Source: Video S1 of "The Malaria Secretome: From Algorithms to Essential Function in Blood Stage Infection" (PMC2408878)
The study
The authors predict which Plasmodium falciparum proteins are sent out of the parasite into the host red blood cell, then test predicted proteins conserved across Plasmodium species by fusing them to GFP and imaging infected human erythrocytes.

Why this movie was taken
It follows one conserved protein of unknown function, PFC0435w (the caption's "PFC0435c" appears to be a misprint), in live infected erythrocytes at the ring (early) stage. The parasites are strain 3D7 with a stably integrated transgene for PFC0435w fused to GFP, driven by the strong calmodulin promoter. The only signal is GFP fluorescence, shown in grey on black; erythrocyte outlines are not marked. Single panel, spinning disc confocal, 31 frames, one per second for about 30 s, 180 ms exposure; playback is 5 frames per second. The printed clock reads 00:00 in both the first and last frames, so it does not resolve the seconds. No scale bar is given.

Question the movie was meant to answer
Where is the GFP fusion protein in ring-stage infected erythrocytes, and does its distribution change over seconds?

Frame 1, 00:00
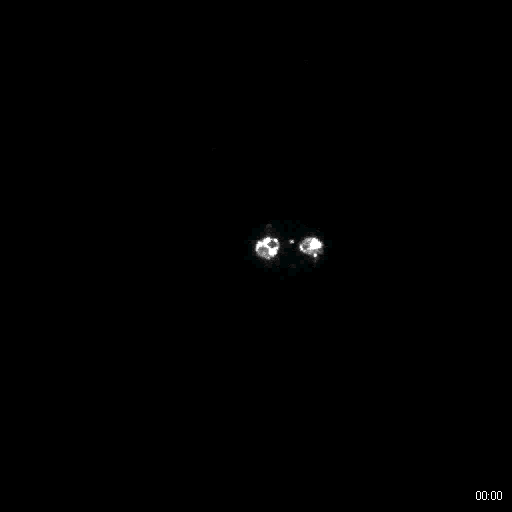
A malaria parasite at the ring stage lives inside a red blood cell that has no nucleus, ER or Golgi, so it must supply the machinery for remodelling its host. Known from other work, exported proteins enter the parasite's ER, are secreted into the parasitophorous vacuole around it, and cross the vacuole membrane through a translocon into the erythrocyte cytosol. Some then collect at Maurer's clefts or other membrane structures. The movie asks where PFC0435w-GFP sits along this route, and whether any of it moves within seconds.

At the start, most of the fusion protein is in or immediately around two parasites, in patches and along the rim, as expected for a pool in the vacuole or at the parasite surface, though the ER could contribute and strong calmodulin-promoter expression may enlarge it. The dimmer areas, two in one parasite, are probably compartments that exclude the protein, such as nucleus, food vacuole or enclosed host cytosol. A separate punctum lies between the parasites, and another touches the edge of the second: candidates for exported protein or for extensions of the vacuole. The first parasite also sends out a faint strand ending in a dim spot about half a parasite width from its rim. This is probably a tubovesicular extension of the vacuole membrane; the fusion has been placed at the neck of that network (PMC5007283). With no erythrocyte outline, I cannot tell whether the parasites share a host cell, or prove that the free punctum is inside one.

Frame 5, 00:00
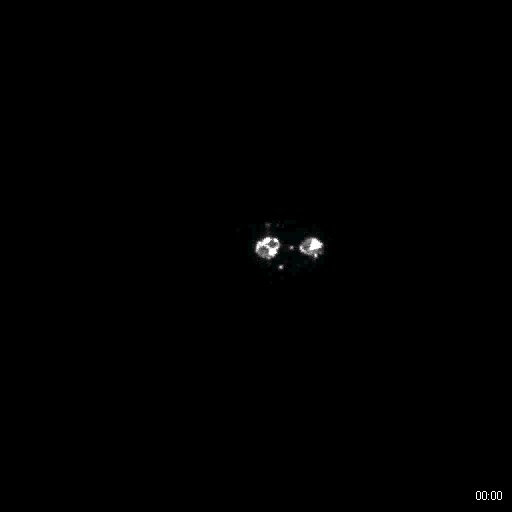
PFC0435w-GFP behaves as two populations: a large pool held at the parasites, and small structures moving beyond them. Over about four seconds the pool keeps its patches, rim and dim compartments. The punctum touching one parasite also stays put, so it is probably tethered to the vacuole or still continuous with it.

The free puncta come and go. The one between the parasites vanishes within a second, and a punctum reappears nearby, a fraction of a parasite width away, by the end. Two more brighten on another side; one then dims, while the other only jitters for the next two seconds. With the parasites still, this is not drift of the whole cell. The puncta most likely wander in and out of the thin optical section; new export or breakdown would have to be improbably fast. The back-and-forth steps suggest diffusion, though at one frame per second I cannot link every spot. In other work, Maurer's clefts are mobile in ring stages, so these are candidates, but without a cleft marker small vesicles fit too.

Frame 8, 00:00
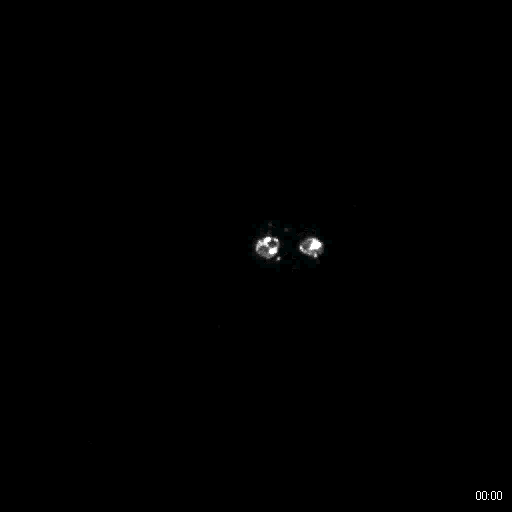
One free structure carrying PFC0435w-GFP wanders up to a parasite, which argues against reading the motion of individual puncta as outward export. If the successive spots are the same structure, it steps toward the gap between the parasites, back partway while dimming, then up beside the rim of the first parasite, brightening again. Each step is roughly a sixth to a third of a parasite width per second. The changing direction fits diffusion in the host cytosol better than directed transport; mature red cells are known to lack microtubule tracks. The dimming probably reflects a brief excursion out of the optical section. One frame beside the rim does not show docking or fusion.

The punctum midway between the parasites is lost within a second. A second after that, two other puncta show beside the second parasite, the stronger nearly as bright as the wandering one at that moment, so at least three free structures are in the section at once. Only one faint spot remains there a second later, near the opposite end of the gap from the wanderer. The punctum on the second parasite stays attached throughout, strengthening the case for a tether or vacuole continuity. The main pool keeps its layout; it dims more in the first parasite (about 16%) than in the second (about 7%), so a small focus change may add to bleaching.

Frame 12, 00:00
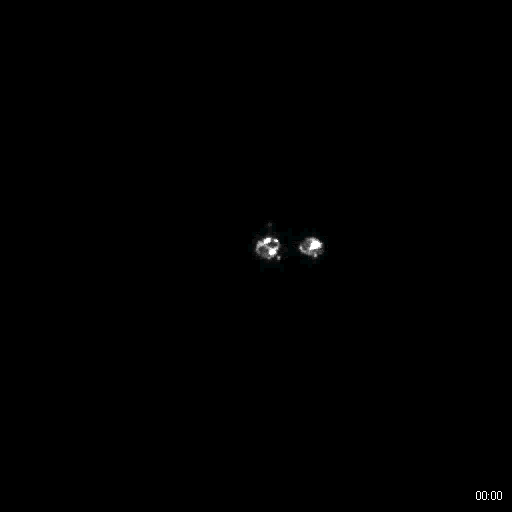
The structure that reached the first parasite's rim is still separate four seconds later, so its approach looks like a loose, reversible encounter. It moves a little outward and brightens, returns to the rim, fades for one frame to a faint bump there, then stands out again beside the rim, assuming it is the same one. A single frame's fading fits a brief move partly out of the optical section, or into the glare of the bright rim, better than fusion followed by new release. Its repeated return suggests transient confinement near the vacuole or a flexible tether as an alternative to fully free diffusion.

Mobility differs among the others. The punctum attached to the second parasite stays put. So does the dim spot beyond the first parasite, and the faint strand still linking it to that parasite offers a reason: it is probably the end of a vacuole-membrane extension, not a free structure. A mobile spot at the end of the gap steps about two fifths of a parasite width in one second before fading. Another flashes up about a third of a width from the second parasite's rim for about a second, as a structure crossing the section would. The main PFC0435w-GFP pool keeps its layout, so no bulk transfer into the host is visible.

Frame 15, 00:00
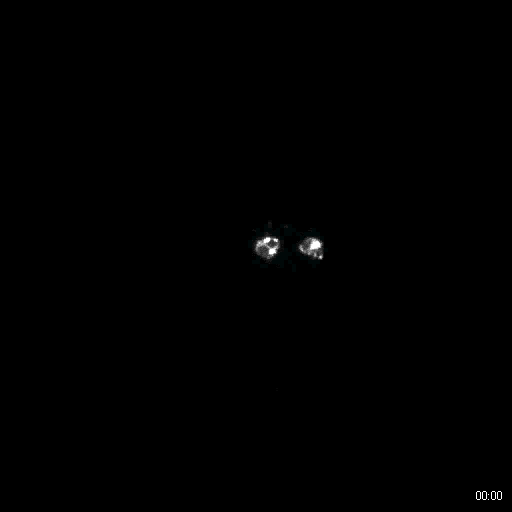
The mobile structures carrying PFC0435w-GFP keep sampling the space around both parasites, while the attached ones hold position. The punctum beside the first parasite steps about a fifth of a parasite width outward. A second later only a faint spot remains back near the rim, and then nothing distinct. If this is the same structure, it probably moved out of the optical section. Its loss weakens the flexible-tether idea a little but does not rule it out, and one second is too short a gap to show fusion.

At the second parasite, the attached punctum stays in place while another appears just beside it, first as a faint bulge and then as a bright spot. The structure that flashed up earlier lay about half a parasite width away, on the other side of the attached punctum, so a link is possible but weak. A vacuole extension tilting into view, or a brightening of the rim itself, would look similar. Transfer of the first parasite's punctum across the gap is unlikely, since it would need a jump of more than one and a half parasite widths and the bulge was already there beforehand. The main pool keeps its layout.

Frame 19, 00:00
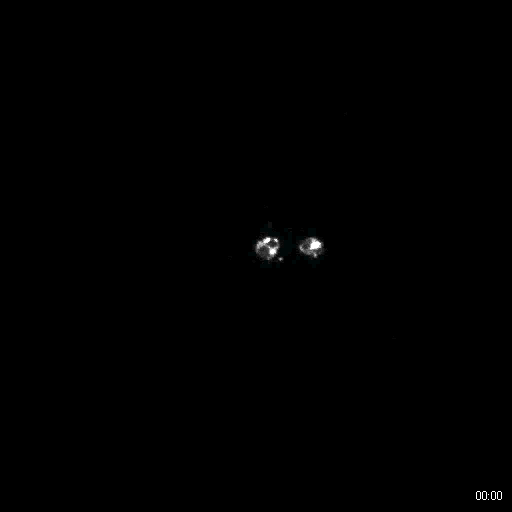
Two separate mobile structures carrying PFC0435w-GFP pass through the section and move independently, lying near opposite ends of the gap between the parasites in the same frame, about one parasite width apart. The first to appear steps toward the first parasite, then back toward the gap, then is lost, each step about a third of a parasite width. As it is lost, the second brightens and moves about a fifth of a width toward the first parasite's rim. Such unrelated, reversing steps again fit diffusion in the host cytosol with passage through the optical section. The second could be the structure that visited this rim earlier, but I cannot link them.

At the second parasite, the bright neighbour fades within a second while the attached punctum beside it persists. This favours a mobile structure leaving focus, though a flexible vacuole extension tilting away remains possible. The main pool keeps its layout, so the puncta's appearance needs no new bulk export.

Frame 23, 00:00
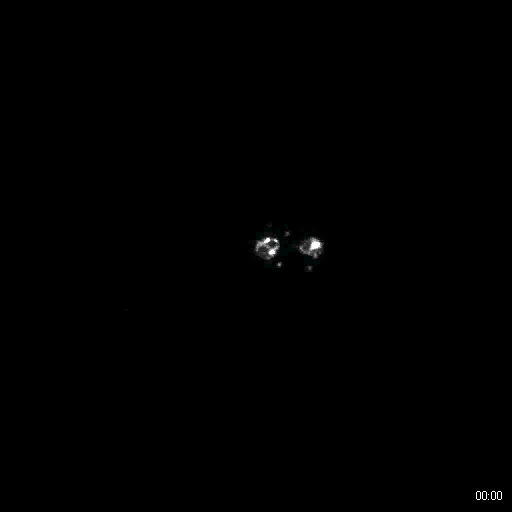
The mobile structures carrying PFC0435w-GFP move independently around parasites that keep their own pattern, and up to four share the section: three clear ones and, for one frame, a fainter fourth at the far end of the gap. One appears close to the second parasite's attached punctum, jumps about half a parasite width away in a second, the largest step so far, then turns and moves about a third of a width back, dimming. The attached punctum stays behind. The mover starts on the opposite side of it from the bright neighbour seen earlier, so I cannot tell whether they are one structure; its own path, well clear of the rim, is that of a free structure. During its jump it briefly has a faint tail, probably motion within the 180 ms exposure, though a second dim structure is possible.

The punctum at the first parasite stays traceable: it nears the rim and dims, then moves outward, ending about a fifth of a width farther away with no visible link. That weakens a short tether. A third wanders near the far end of the gap with smaller steps, an eighth to a quarter of a width. Such varied, reversing steps favour diffusion over directed export, perhaps among structures of different size or local confinement.

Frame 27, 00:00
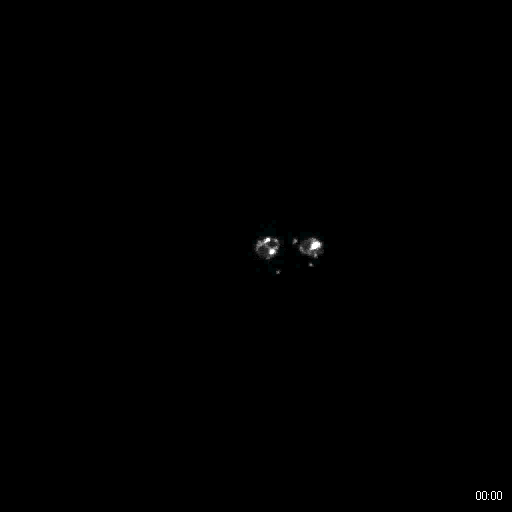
A mobile structure carrying PFC0435w-GFP meets the second parasite's rim and comes away again, as in the reversible encounters at the first parasite. It brightens on the rim facing the gap, separates a second later, blurs with a faint bridge back to the parasite, then moves about a quarter of a parasite width along the gap, with no visible link. Budding from the vacuole would look similar, but a faint haze already lay just outside this rim beforehand, so I favour a structure coming into focus. The bridge may be motion blur or a brief contact.

The earlier punctum in the gap is still faintly visible when this one brightens, so at least four mobile structures exist. The punctum below the first parasite drifts about a third of a width outward, briefly looking two-lobed, while the one below the second only jitters and ends slightly closer to it. These unlike paths still suit independent diffusion, perhaps locally confined. The attached punctum and main pool hold their layout.

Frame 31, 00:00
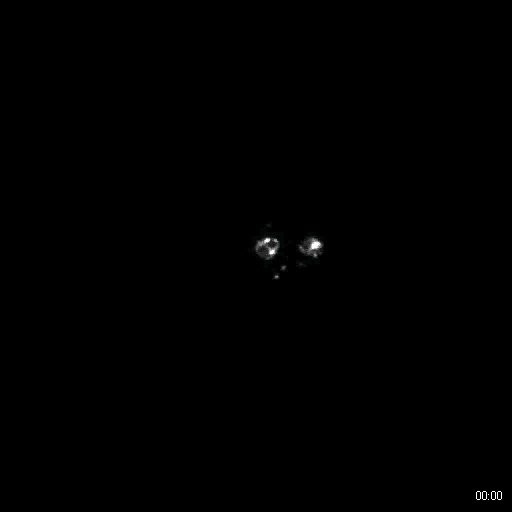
The mobile PFC0435w-GFP structures keep wandering, some close to a vacuole rim. The punctum outside the second parasite fades, with a faint spot nearer the rim; a second later a bulge sits on that rim, then a separate punctum lies about a third of a parasite width into the gap. This looks like another brief encounter, though one-second gaps leave budding possible. A further structure shows faintly near the far end of the gap for two frames, then is lost.

In the last second, two puncta lie outside the first parasite where there was one, with a faint spot outside the second. The shortest links would have the first parasite's punctum step about a seventh of a width, the gap punctum step about two fifths to become the faint spot, and a third structure enter the section. A jump of the gap punctum by two thirds of a width, or a split of the already broad punctum, would also fit; I cannot tell. That makes three mobile structures in the final frame. The dim spot beyond the first parasite is not a fourth: it has kept its place and was linked to the parasite by a strand, which suits an extension of the vacuole membrane.

The attached punctum and main pool persist, the pool at about half its starting brightness, probably from bleaching. Over 30 seconds, then, mobile structures redistribute without net direction or visible bulk export. Earlier work describes the same behaviour for compartments carrying this fusion (PMC5007283). Their identity as young Maurer's clefts remains untested here.

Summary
A *P. falciparum* ring secretes proteins toward its vacuole and, as known from other work, sends some onward into a host erythrocyte that has no secretory system of its own. The printed clock stays at 00:00, so times here are frame counts at one per second.

At 0 s most PFC0435w-GFP lies at two parasites, in patches and along a rim, and two dim compartments in one parasite exclude it. One punctum sits between the parasites, another is attached to the second, and a faint strand from the first ends in a dim, fixed spot. Two free puncta share a frame by 2 s and three by 6 s. By about 7 s one is beside the first parasite's rim, where it comes and goes for several seconds. By about 14 s another appears beside the attached punctum, then fades. From about 20 s up to four move independently. Their reversing steps, mostly up to two fifths of a parasite width per second and once about half, fit diffusion. The main pool falls to about half its brightness, probably by bleaching, but keeps its layout.

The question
The movie answers this partly. It shows clearly that PFC0435w-GFP is mainly at the parasites, with a smaller share in separate puncta, and that the puncta redistribute within seconds while the main pool, the attached punctum and the spot on the strand stay put. The first frame shows these populations. The frames near 7, 14, 22 and 30 s show puncta in new places around parasites that have not moved.

Lying outside the parasites, the puncta support export into the host cytosol, but without an erythrocyte outline this is not proven. In other work, such compartments occur mainly in mid-rings, show no set direction, and resemble compartments in dye-stained wild-type infections, so the transgene does not seem to create them. The native protein is made later, in trophozoites, so it is unlikely to be their normal content, and the C-terminal GFP may mask a possible ER-retention signal (PMC5007283). The movie cannot separate vacuole from parasite surface or ER, identify the puncta as Maurer's clefts, or show export itself. One-second gaps and a thin optical section leave most tracks uncertain.

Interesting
1. A dim spot about half a parasite width beyond the first parasite stays nearly fixed while other puncta roam, and a faint strand joins it to that parasite, clearest in the first third. It may be part of the tubovesicular network, whose junction with the vacuole is known to carry this fusion (PMC5007283). Confidence: high that it is stationary, moderate that it is connected, low to moderate for the identity. Test: image a vacuole-membrane marker in 3D, and bleach the spot to see whether signal returns from the parasite.

2. Mobile puncta repeatedly come up to a vacuole rim and move away, which could be chance collision, brief tethering or budding. Confidence: moderate for proximity, low for contact. Test: fast volumetric imaging with a vacuole-membrane marker, and bleaching one parasite's pool to see whether nearby puncta recover.

3. The free puncta stay between and close around the two parasites, and none is seen clearly beyond their outer sides. Together the parasites span just under three parasite widths, which, if each ring is 2 to 3 µm wide, is about one erythrocyte. They may share a host cell and a common set of exported structures. Confidence: low to moderate. Test: image the host outline, then photoconvert one parasite's tagged protein and look for its puncta near the other.

